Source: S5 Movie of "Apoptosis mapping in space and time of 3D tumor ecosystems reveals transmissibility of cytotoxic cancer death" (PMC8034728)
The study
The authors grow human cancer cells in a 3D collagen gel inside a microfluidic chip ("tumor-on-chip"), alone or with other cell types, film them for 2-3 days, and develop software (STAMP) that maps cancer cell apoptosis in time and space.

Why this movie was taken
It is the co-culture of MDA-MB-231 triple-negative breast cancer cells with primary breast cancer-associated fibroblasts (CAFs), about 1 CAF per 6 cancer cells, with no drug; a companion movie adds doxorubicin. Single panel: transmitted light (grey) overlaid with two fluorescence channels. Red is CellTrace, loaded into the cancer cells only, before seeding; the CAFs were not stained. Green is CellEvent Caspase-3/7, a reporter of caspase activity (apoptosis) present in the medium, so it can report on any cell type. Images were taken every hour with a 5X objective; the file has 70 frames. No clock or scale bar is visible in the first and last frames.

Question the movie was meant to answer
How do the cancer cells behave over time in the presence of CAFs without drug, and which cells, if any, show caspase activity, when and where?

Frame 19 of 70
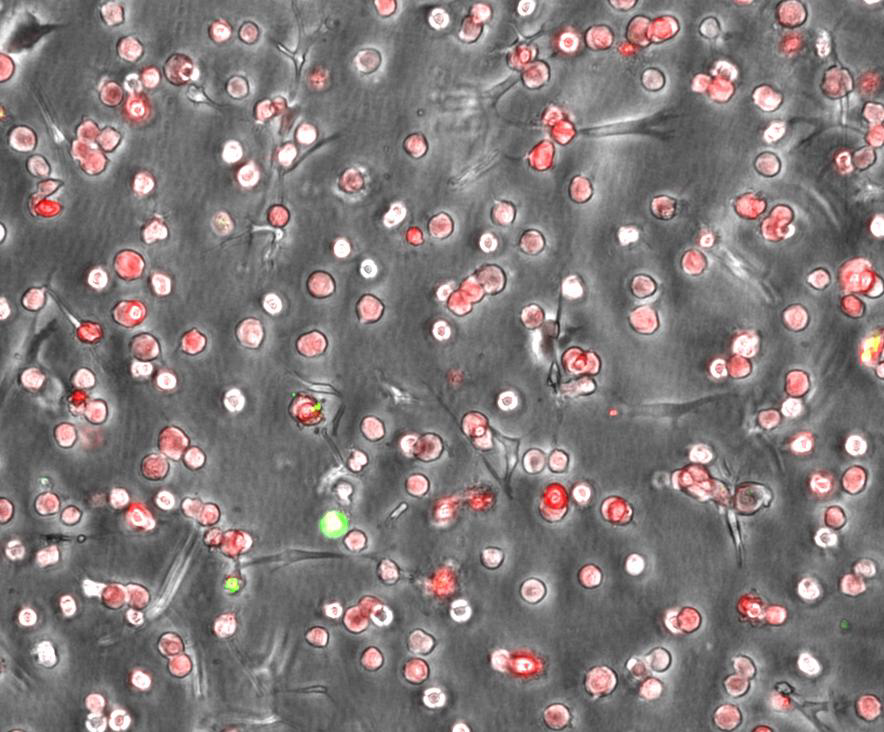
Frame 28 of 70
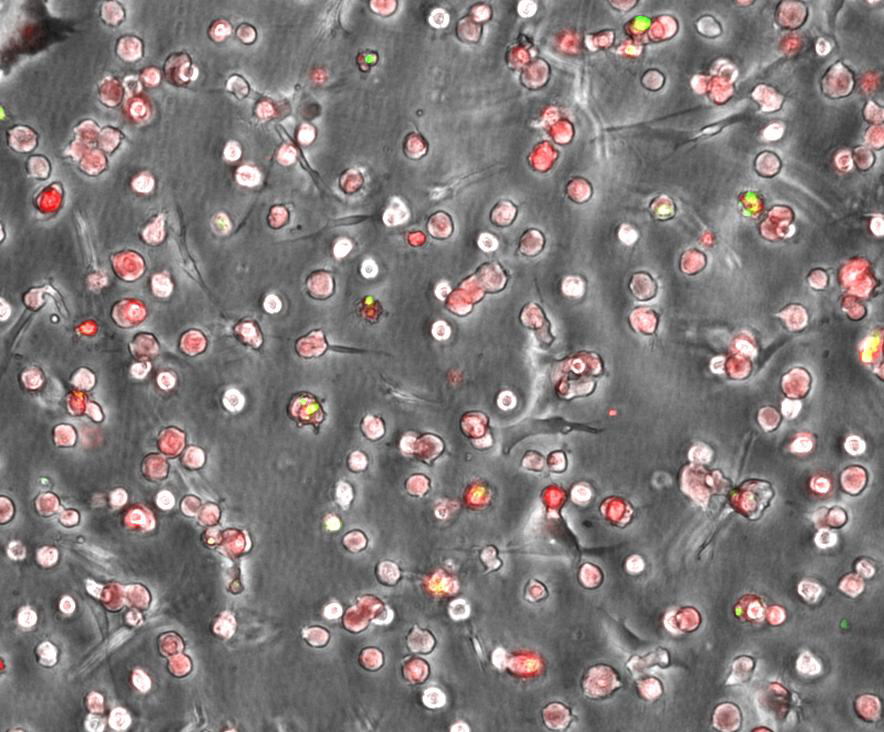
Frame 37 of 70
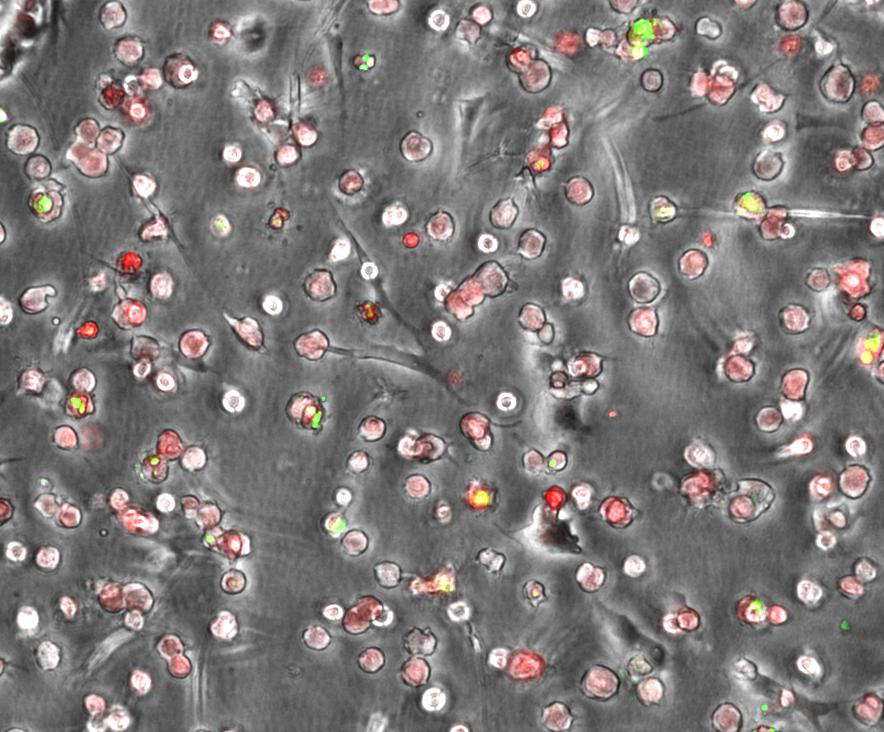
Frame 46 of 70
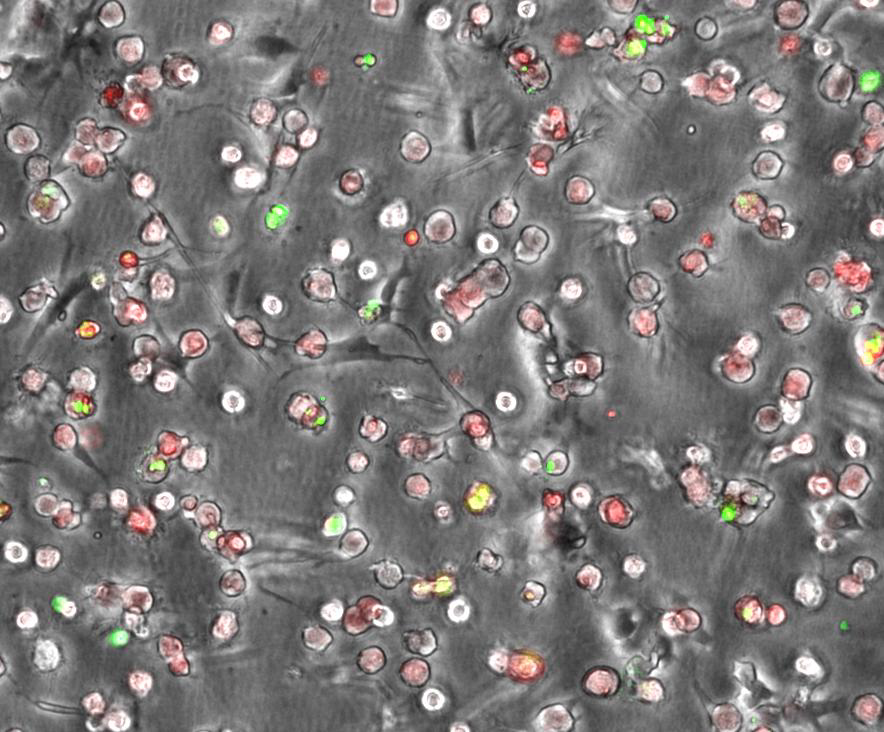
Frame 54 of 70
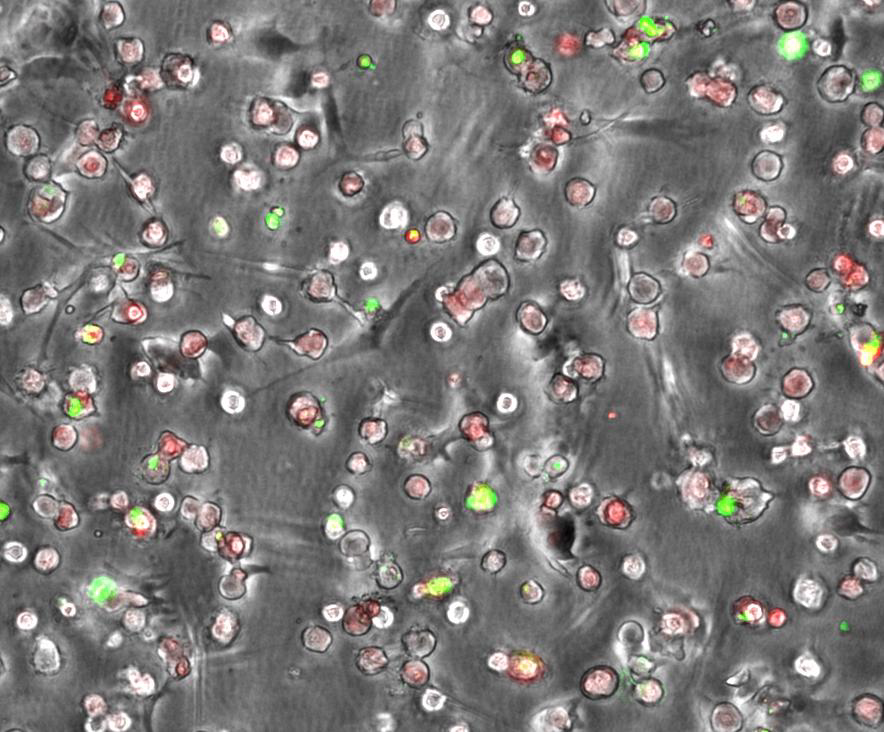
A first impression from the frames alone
A cancer cell stays shrunken for nearly two days before caspase signal, which appears as its neighbour changes shape. Seen: the small cell is already compact by frame 14. It becomes a spiky, dense, strongly CellTrace-positive body at frames 28-54 with no clear caspase signal, then gains signal from about frame 60. Its larger neighbour is round until about frame 56. At frames 58-62 it darkens, and by frames 62-70 it is a curved dark body with a growing bright halo beside the now positive cell. Established: apoptotic cells usually pass from shrinkage to effector caspase activity within hours. Inference: a roughly 45 h gap suggests quiescent shrinkage, a caspase-independent corpse, or a body whose reporter signal needs a second event such as uptake or DNA exposure. The neighbour's coincident change could be spreading around it, efferocytosis, or its own death. The late signal could also come from the neighbour.

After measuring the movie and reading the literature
A few collapsed cells gain caspase signal late
In drug-free gel cultures, five hand-picked cancer cells collapsed, stayed as labelled bodies for about 19-51 hours, then brightened and lost about half of their cell label, and in all five the caspase signal appeared within 7 hours before or after that second event; with drug, the two events were often far apart.

What would settle the cause is missing: no membrane dye, z-stack, caspase inhibitor, raw channels or unselected count. The timing is seen; the mechanism is untested.

A dying cell usually shrinks, blebs and turns caspase-positive within hours. The first reader noticed one cancer cell that seemed to wait almost two days. The pair lies right of centre, in the upper third of the field.

The delay is real in the pixels. The cell is compact by frame 11-14, collapses into a spiky, label-rich body at about frames 19-24, then hardly moves for 30 h with no green above the display floor. Green appears at frame 62, about 40 h after collapse.

The reader missed an event between. At frames 55-56 the body brightens and loses half its CellTrace (46.7 to 22.7 in matched unclipped pixels). Green follows six hours later. The neighbour is a poor explanation: it was irregular by frame 44 and never becomes green.

Similar bodies exist. Of 19 chosen by eye in four movies, 16 brightened again and 12 of those lost about half or more of their label; the 3 that did not brighten kept it. In the drug-free movies, 5 of 5 dated bodies turned green within 7 h of brightening. A sixth, (457,378), showed green only in the last frame, about 21 h after.

The counts also speak against a simple rule. Over all movies green came at or after brightening in 6 of 15 bodies and before it in 9, by 5-37 h in 6. Two bodies turned green with no brightening or label loss. Four of 16 lost much less than half. The search favoured long waits, and in-focus cells in this movie usually turned green 2-12 h after blebbing.

My reading for the target is collapse into a label-retaining corpse and later membrane failure, about 45% likely; that rupture made the reporter visible is less likely. The main rival is a reporter cleaved earlier but below the display floor; defocus may contribute.

The paper dates death by green threshold crossing and does not describe this sequence (Figs 2, 5, 6). Loss of a soluble label as a sign of rupture is known, typically 45 min to 3 h after caspase activation, and CellEvent is known to report later than Annexin V. What remains is the long drug-free wait in a few bodies: a caution for reporter-based dating of death, not a new mechanism.

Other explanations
Shares are my judgement.

1. Reporter cleaved early but below the display floor, with a slow crossing (25%). For: the target's green ramps over 8 h; green precedes brightening in 9 of 15; the authors say early weak signals may be lost under threshold. Against: at (798,45) green goes from 5 (f49) to 113 (f51), together with brightness and red.

2. z-movement of a defocused body (15%; may contribute). For: bright and dim states resemble opposite sides of focus; nearly all S5 cases are defocused; CAF streaks pass at f20-28 and f48-56. Against: it occurs without CAFs in S1 and S2; refocusing should not halve red; global sharpness is stable. Not excluded without z-stacks.

3. Living compact cell that starts ordinary death at f55-62 (5%). For: many small round cells stay green-negative. Against: spiky, immobile, low-contrast state for 30 h.

4. Quenching of green by dense CellTrace until it leaks (5%). For: red falls as green rises. Against: many bodies are red and green together. Untested.

5. Efferocytosis or signal from the neighbour (5%). For: the neighbour folds at f60 and dark material appears at f62. Against: green sits in the small body, the neighbour stays at 2-6, isolated bodies behave alike.

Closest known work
Nearest: PMC5253725 (opened). Cancer cells with a soluble caspase FRET probe: sudden loss of the probe after cleavage is secondary necrosis, on average 45 min to 3 h after caspase activation; loss without cleavage is primary necrosis. Same: loss of a soluble label read as rupture in single cells. Left as new: a wait of 19-51 h between collapse and the reporter in five drug-free hand-picked bodies in 3D gel, with label loss within 7 h of the reporter.

PMC5261025 (opened): Annexin V labels sooner and more cells than CellEvent in MEFs. Same: CellEvent reports late. Differs: 2D, scale of hours, no label loss.

PMC4683324 (opened): CellEvent dye binds nuclear DNA after cleavage and dead cells remain visible; no such lag in the passages read.

PMC8720079, PMC8289853 (opened): secondary necrosis when corpses are not cleared; permeability readout depends on the dye. General support.

PMC3901126 (abstract only): early apoptotic shrinkage (30-120 min), independent of caspase-3 activation.

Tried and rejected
A first candidate at (318,77) was examined before the described pair was located; it became a second case. A loose search for bright-to-dim red bodies gave 97-175 candidates per movie, mostly ordinary cells. A stricter one gave 10, 9, 11 and 45, still mixed, so the list was chosen by eye. That search required at least 8 dim frames, so it favours long waits; (98,278) at about 10 h was not among the 19. In-focus S5 cells usually turn green about 2-12 h after blebbing, read by eye from a check, so the long wait is not typical. Free tracking lost the S1 body; fixed windows were used. Automatic collapse frames can mark an earlier brightness drop than the spiky stage (target f11), which lengthens some lags. The neighbour as a necessary trigger was rejected because isolated bodies behave alike; global refocus was rejected on sharpness. Part of the apparent red loss is clipping, so only unclipped pixels are used; pixel-by-pixel matching was done for the target only.

